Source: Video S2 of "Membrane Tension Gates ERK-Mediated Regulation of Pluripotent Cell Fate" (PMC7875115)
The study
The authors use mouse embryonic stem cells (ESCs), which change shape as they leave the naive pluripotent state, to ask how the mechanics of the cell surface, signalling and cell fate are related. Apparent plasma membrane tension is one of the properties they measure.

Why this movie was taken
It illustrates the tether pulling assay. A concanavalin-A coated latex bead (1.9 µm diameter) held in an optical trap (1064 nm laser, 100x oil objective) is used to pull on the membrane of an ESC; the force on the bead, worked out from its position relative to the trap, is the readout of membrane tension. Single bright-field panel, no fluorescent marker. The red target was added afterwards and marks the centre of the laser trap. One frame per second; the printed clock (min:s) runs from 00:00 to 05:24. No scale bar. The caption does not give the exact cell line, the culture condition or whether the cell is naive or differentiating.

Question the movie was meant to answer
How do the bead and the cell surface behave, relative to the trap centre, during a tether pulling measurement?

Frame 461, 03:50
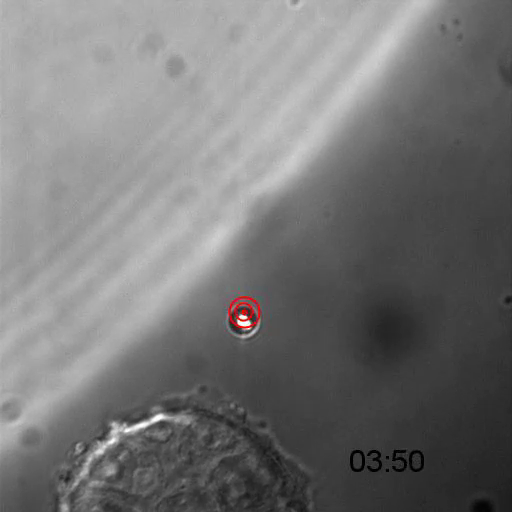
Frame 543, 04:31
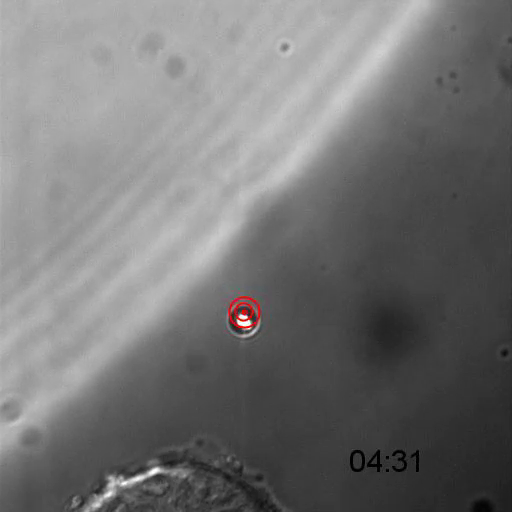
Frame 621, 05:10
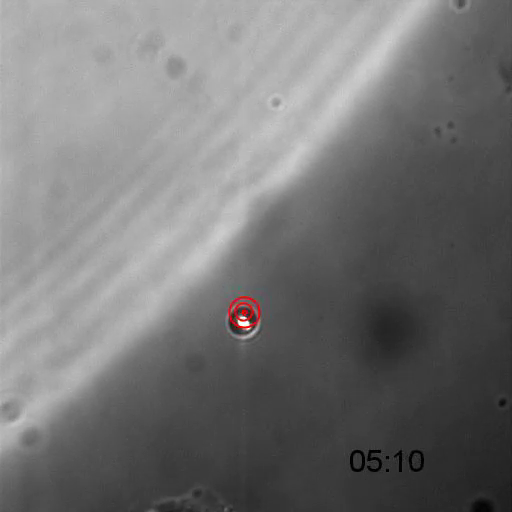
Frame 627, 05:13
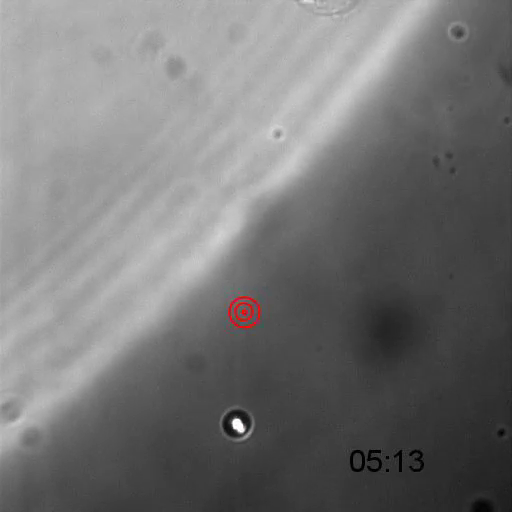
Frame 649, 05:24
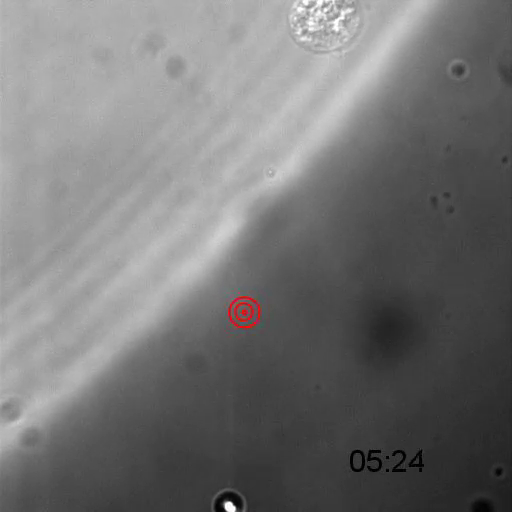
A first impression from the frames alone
Recoil toward the cell is slow, decelerates and stops well short of the surface. Frames: after 05:10 the bead closes on the cell by about 4 µm in 3 s, judged against chamber specks. It slows to about 0.1 µm/s by 05:24, after roughly 6.5 µm of an estimated 10 µm tether. Known: water drag on a 1.9 µm bead at these speeds is only hundredths of a piconewton, far below usual tether forces. Inference: lipid returning past membrane proteins and cortical anchors may limit retraction, so free recoil could measure membrane flow resistance with the trap off. A slack or actin-containing tether, coverslip friction or residual trapping could also slow the bead.

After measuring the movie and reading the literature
Freed bead drifts back slowly toward the cell
In one recorded event, a bead on a membrane thread left the laser trap and crept back toward the stem cell over about 14 seconds, far more slowly than water drag alone would require, but the movie cannot show what held it back.

One event in one movie. At 05:10 a bead on a tether about 200 s old leaves the trap and moves toward a mouse embryonic stem cell. The tests that would decide why (repeat releases, labelled actin, actin or linker perturbation, known bead height) cannot be run here, so the cause is untested.

The motion is real. The stage is moving, so I measured against attached specks, which follow the cell within about one pixel. The bead closes on the cell at about 2.2 um/s in the first second and about 0.05 um/s at the end, covering about 7.5 um of about 12.5 um in 14 s (scale assumed). The first reader's numbers hold, but 'stops' is not shown: the bead reaches the picture border and may still be creeping. A bead-like particle in the chamber moves with the stage and not toward the cell. The line that looks like a tether is mainly camera smear.

Water drag is hundredths of a piconewton, so that is the net pull on the bead, although the trap offset just before release suggests some 76 pN (rough). The first reader proposed that lipid returning past anchors sets the speed. In theory this is incomplete: a fluid tube that shortens without draining widens and still pulls with tens of piconewtons. Something in the tether may bear compression, or the tether lost its load another way. F-actin is a candidate, since tethers from mouse ESCs fill with it over about 150 s (PMC8960877).

Three measurements weaken that. In the last 53-s hold the offset falls smoothly by about one pixel, without the load-and-fail peaks of actin-loaded axon tethers. About a quarter of the tether was drawn in the last 8 s. The sideways jitter that would place the bead in free fluid matches only one of three floating-looking objects significantly, and along y the attached specks match as well, so glass contact stays possible. The smooth force decay and the force rise during pulling fit friction at the tether base, which may act together with actin.

The paper plots static trap force (Figs 1E, 2B, 2H, 3B, 4D, 4G) and shows one still after release without comment (Fig. S1E). The two other movies hold no bead. Slow tether retraction and actin-filled tethers are known; what is left as new is a single recoil trace. The deciding test is deliberate release, repeated after short and long holds, with actin labelled and with latrunculin.

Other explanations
Lipid return resisted by membrane-cortex anchors alone (first reader), about 25%. For: offset relaxes smoothly in the hold, as flow resistance would give; it rises 1.76 px (about 15 pN) as the stage speeds up to 5-10 px/s, an apparent pulling friction near 25 pN s/um, the same order as 60-76 pN over 2-3 um/s of recoil. Against: cannot by itself explain near-zero tip force with about 5 um of tether left (theory).
Slack or partly broken tether, about 15%. For: net force on the bead is tiny; late restraint looks weak. Against: early motion is directed at the cell at 2 um/s.
Bead rubbing on coverslip or gelatin, about 10%. For: height unknown; sideways jitter matches only 1 of 3 floating-looking objects. Against: sideways jitter does not match attached specks (-0.26); bead image nearly unchanged (match 0.97 or better). Not excluded.
Residual laser, about 5%. Against: 7.5 um of travel away from the trap. Shut-off and pull-out cannot be told apart.
Bulk flow, stage or tracking artefact, <5% for the main recoil; flow does contaminate late steps.
Wrong clock: positions were recorded every 90 ms (Methods), shown every second (caption). If recoil were 11 times faster, net bead force is still only about 0.3 pN.

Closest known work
Nearest: PMC8960877 (opened): tethers pulled from mouse ESCs and other cells fill with F-actin over about 150 s, coil, and pull harder than bare tethers. Same: cell type and assay. Different: bead held by the trap or glued to glass; no free recoil in the passages read. What is left as new is one unlabelled free-recoil trace.
PMC13578904 (opened): actin enters axon tethers, with load-and-fail force peaks after about a minute in at least 50%; trap on. Our hold shows no such peaks.
PMC3701085 (opened): F-actin in tethers of all cell types tested; static forces.
PMC11580022 (opened): membrane flow is resisted mainly by the cytoskeleton, cell-type dependent; supports the friction rival.
PMC8230032 (opened): neutrophil tether review; tethers viscoelastic, long ones retract given time.
Shi et al. 2018 is known only through the citation in PMC11580022. Older tether-release papers are not reachable here and may hold the same measurement.

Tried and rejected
Faint line as visible or second tether: mainly smear. Stage motion as cause: rejected. Common drift of suspended objects in the early phase: rejected on one particle. Telling mechanisms apart by curve shape: failed. Tension from thermal sideways jitter: dropped, jitter may be fluid motion. y jitter as evidence of suspension: withdrawn, the attached trio correlates too. Actin load-and-fail peaks during the hold: looked for, not found; smooth relaxation instead, and steps of about 1 px are detectable since the 1.76 px rise during pulling was seen. Small upper speck and arriving cell in early frames: tracking unreliable, not used. First full-ring bead fit correlated poorly (0.6), replaced by a check.

